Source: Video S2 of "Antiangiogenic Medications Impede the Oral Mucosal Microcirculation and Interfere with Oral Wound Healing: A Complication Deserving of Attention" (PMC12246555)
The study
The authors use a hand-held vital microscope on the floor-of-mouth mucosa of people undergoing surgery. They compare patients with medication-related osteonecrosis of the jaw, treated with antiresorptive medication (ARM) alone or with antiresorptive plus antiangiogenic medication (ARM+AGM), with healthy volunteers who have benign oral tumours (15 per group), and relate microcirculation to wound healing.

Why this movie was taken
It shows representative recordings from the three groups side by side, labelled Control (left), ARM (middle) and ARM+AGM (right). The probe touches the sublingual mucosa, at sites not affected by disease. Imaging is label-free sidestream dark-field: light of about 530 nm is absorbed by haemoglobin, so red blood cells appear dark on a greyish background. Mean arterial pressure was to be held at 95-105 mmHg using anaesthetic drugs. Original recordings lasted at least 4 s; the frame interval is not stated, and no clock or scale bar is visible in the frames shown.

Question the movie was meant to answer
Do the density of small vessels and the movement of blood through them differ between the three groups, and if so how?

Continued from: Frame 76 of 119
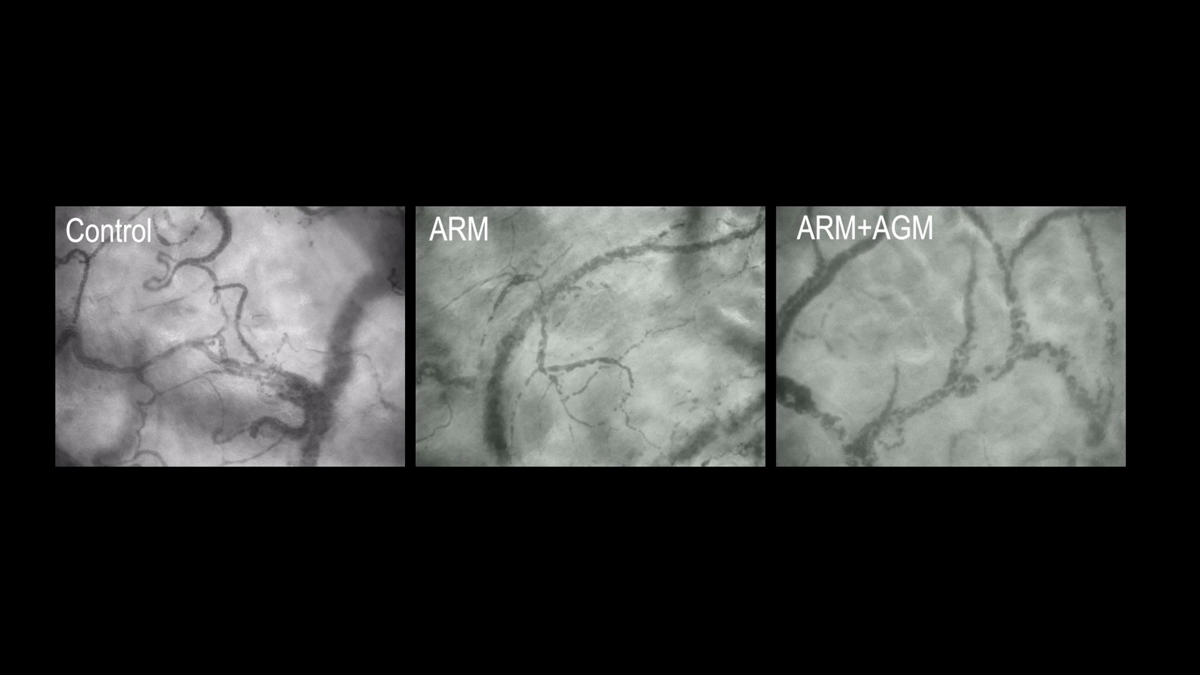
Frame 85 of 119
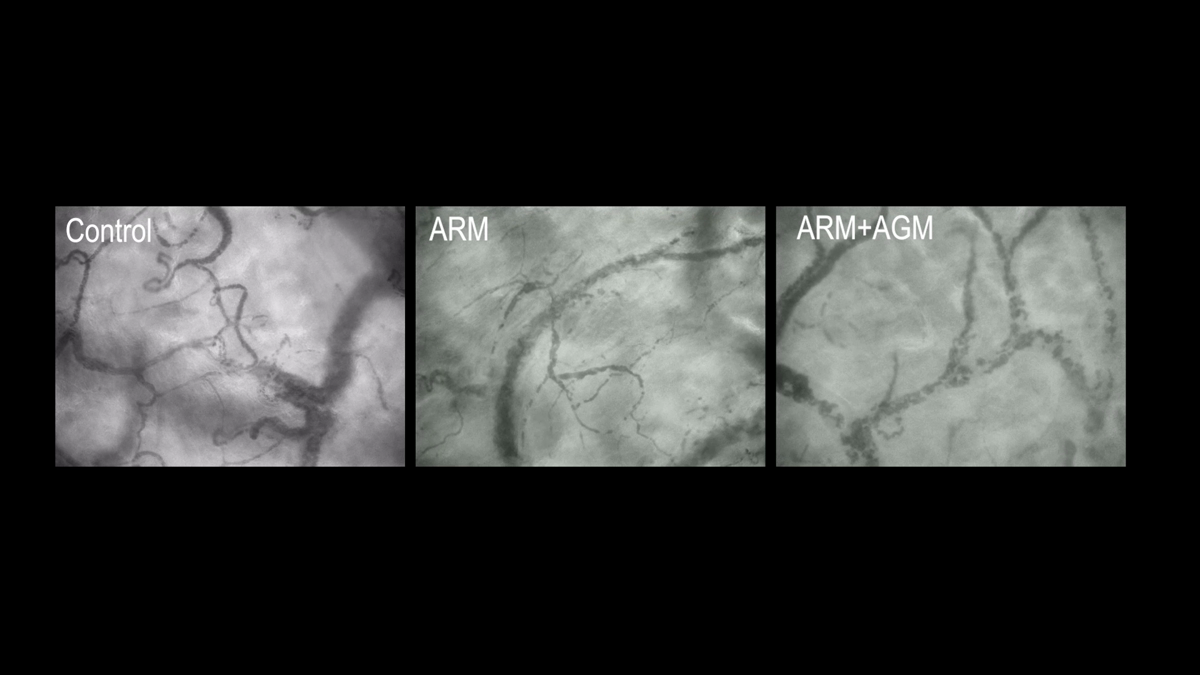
Red cells in the ARM mucosa are moving in some vessels while standing still in others nearby. The column in the capillary below the large curved vessel, which has been creeping upward, now reaches that vessel, so an unbroken file of cells links the branch point to it. Cells in the outer limb of the loop advance in the same sense, toward the branch point. Together these suggest that this capillary drains into the curved vessel and that its flow has picked up. In the out-of-focus, probably deeper vessel at the edge of the field, two dark masses separated by a paler notch shift and merge into a more continuous, ragged column, so blood there is probably moving too, though changing focus could contribute. The isolated cells beside the large vessel keep their spacing as the tissue slides, so those capillaries contribute little oxygen delivery. Supply therefore looks uneven from vessel to vessel rather than uniformly arrested.

In the ARM+AGM mucosa, the aggregate keeps its cell-free hole, further supporting near-stasis, and the clump train below the fork has slowed further, to almost no advance. In the control, the mouth of the granular vessel stays dense and streaked and its cells continue away from the wide vessel.

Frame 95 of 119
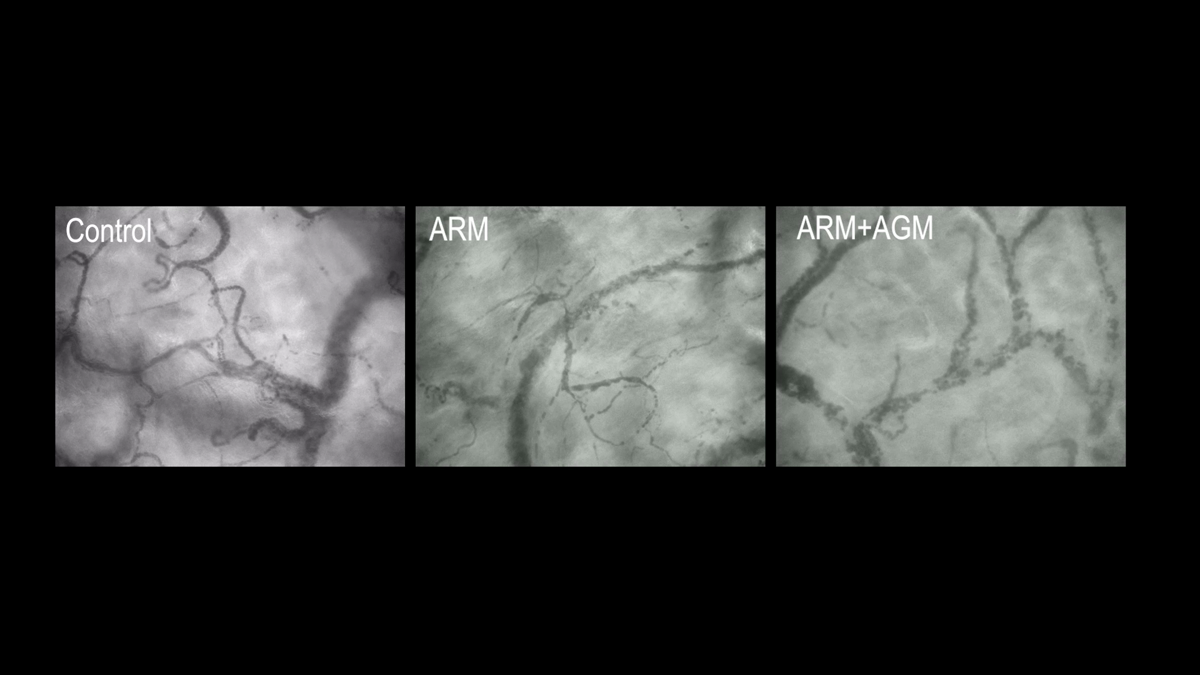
In the ARM mucosa, a second cell-poor stretch is passing along the large curved vessel while cells continue to flow ahead of it. Cells thin out between the capillary crossing and the vessel's dark column, leaving a pale stretch and a blunt clump at the column's end. The clump holds its place relative to the capillary branch point over the last few frames, yet the cells in front of it move on and those beyond the crossing keep streaming. So the pale stretch is probably where flow draws cells away faster than the column replaces them. A local resistance could hold the clump, or the vessel may dip deeper there as the tissue slides. The capillary joining at the crossing remains filled and its cells still advance, as do those in the loop's outer limb, whereas the beaded segments below the branch point keep their order and spacing.

In the control, the mouth of the granular vessel becomes paler and more mottled as cells move off, away from the wide vessel. In the ARM+AGM mucosa, the fork train and shared trunk still creep, more slowly than in the earlier intervals, while the aggregate stays put.

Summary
The sublingual mucosa receives oxygen from red cells passing through capillaries; here haemoglobin absorption shows only the red cells, and whole-tissue sliding was discounted. In the control, cells stream through coiled vessels, and in a granular vessel they move away from the wide vessel, speeding up as the lumen narrows. A packed column passes down an upright limb and through the coil (frames 31–64); cells then crowd at the granular vessel's mouth and disperse by frame 73. In the ARM mucosa, flow is uneven. Beaded capillaries stay still throughout, but cells move along the large curved vessel, carrying a cell-poor gap to the capillary crossing (frames 12–73), with a second following (95). One capillary, still at first, creeps from about frame 42 and reaches the curved vessel by 85. In the ARM+AGM mucosa, mostly wider vessels, probably venules, remain visible. Clumps creep toward the shared trunk and slow after frame 73. A side-branch aggregate, parked until about frame 31, advances into the junction by 73, while an aggregate below the wide vessel keeps its cell-free hole from 34 to 95. Low shear, adhesion between cells, local blockage or probe pressure could each explain this.

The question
The movie answers partly. Visible vessels are sparsest in ARM+AGM: their traced length is roughly 20–35% lower than in the other two fields, depending on the detection threshold, whereas ARM and control are similar. Flow differs too. The fastest control cells move about 3 pixels per frame and those in the ARM curved vessel about 1–2, whereas ARM+AGM clumps mostly move 1 or less, with short faster spells in the trunk. The ranges overlap: one control coil limb creeps at about 0.4 and several ARM capillaries are static. The frame interval and scale are unknown, very fast flow could be misread between frames, focus varies, and each field comes from one person, so no group-level conclusion follows.

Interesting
First, stalled and moving blood lie side by side in ARM+AGM (frame 53), and one parked aggregate later moves. This suggests local, partly reversible resistance beyond low driving pressure. Near-stasis of the lower aggregate is fairly certain, the cause is not. Timed recordings at several probe pressures, with velocity mapping of each branch, would test it.

Second, cell-poor gaps travel along the ARM curved vessel while most beaded capillaries stay still and one resumes flow. Red cells may be distributed unevenly at branch points, or resistance may change locally. I have moderate confidence in the movement and low confidence in the cause; longer, stabilised recordings with haematocrit estimates for each branch could separate these.

Third, the faint segments between ARM+AGM vessels may be capillaries that persist but receive few red cells, rather than capillaries that have regressed. I have low confidence. A fluorescent plasma tracer would reveal perfused but cell-poor capillaries; in biopsies, collagen IV sleeves lacking CD31-positive endothelium would support regression.

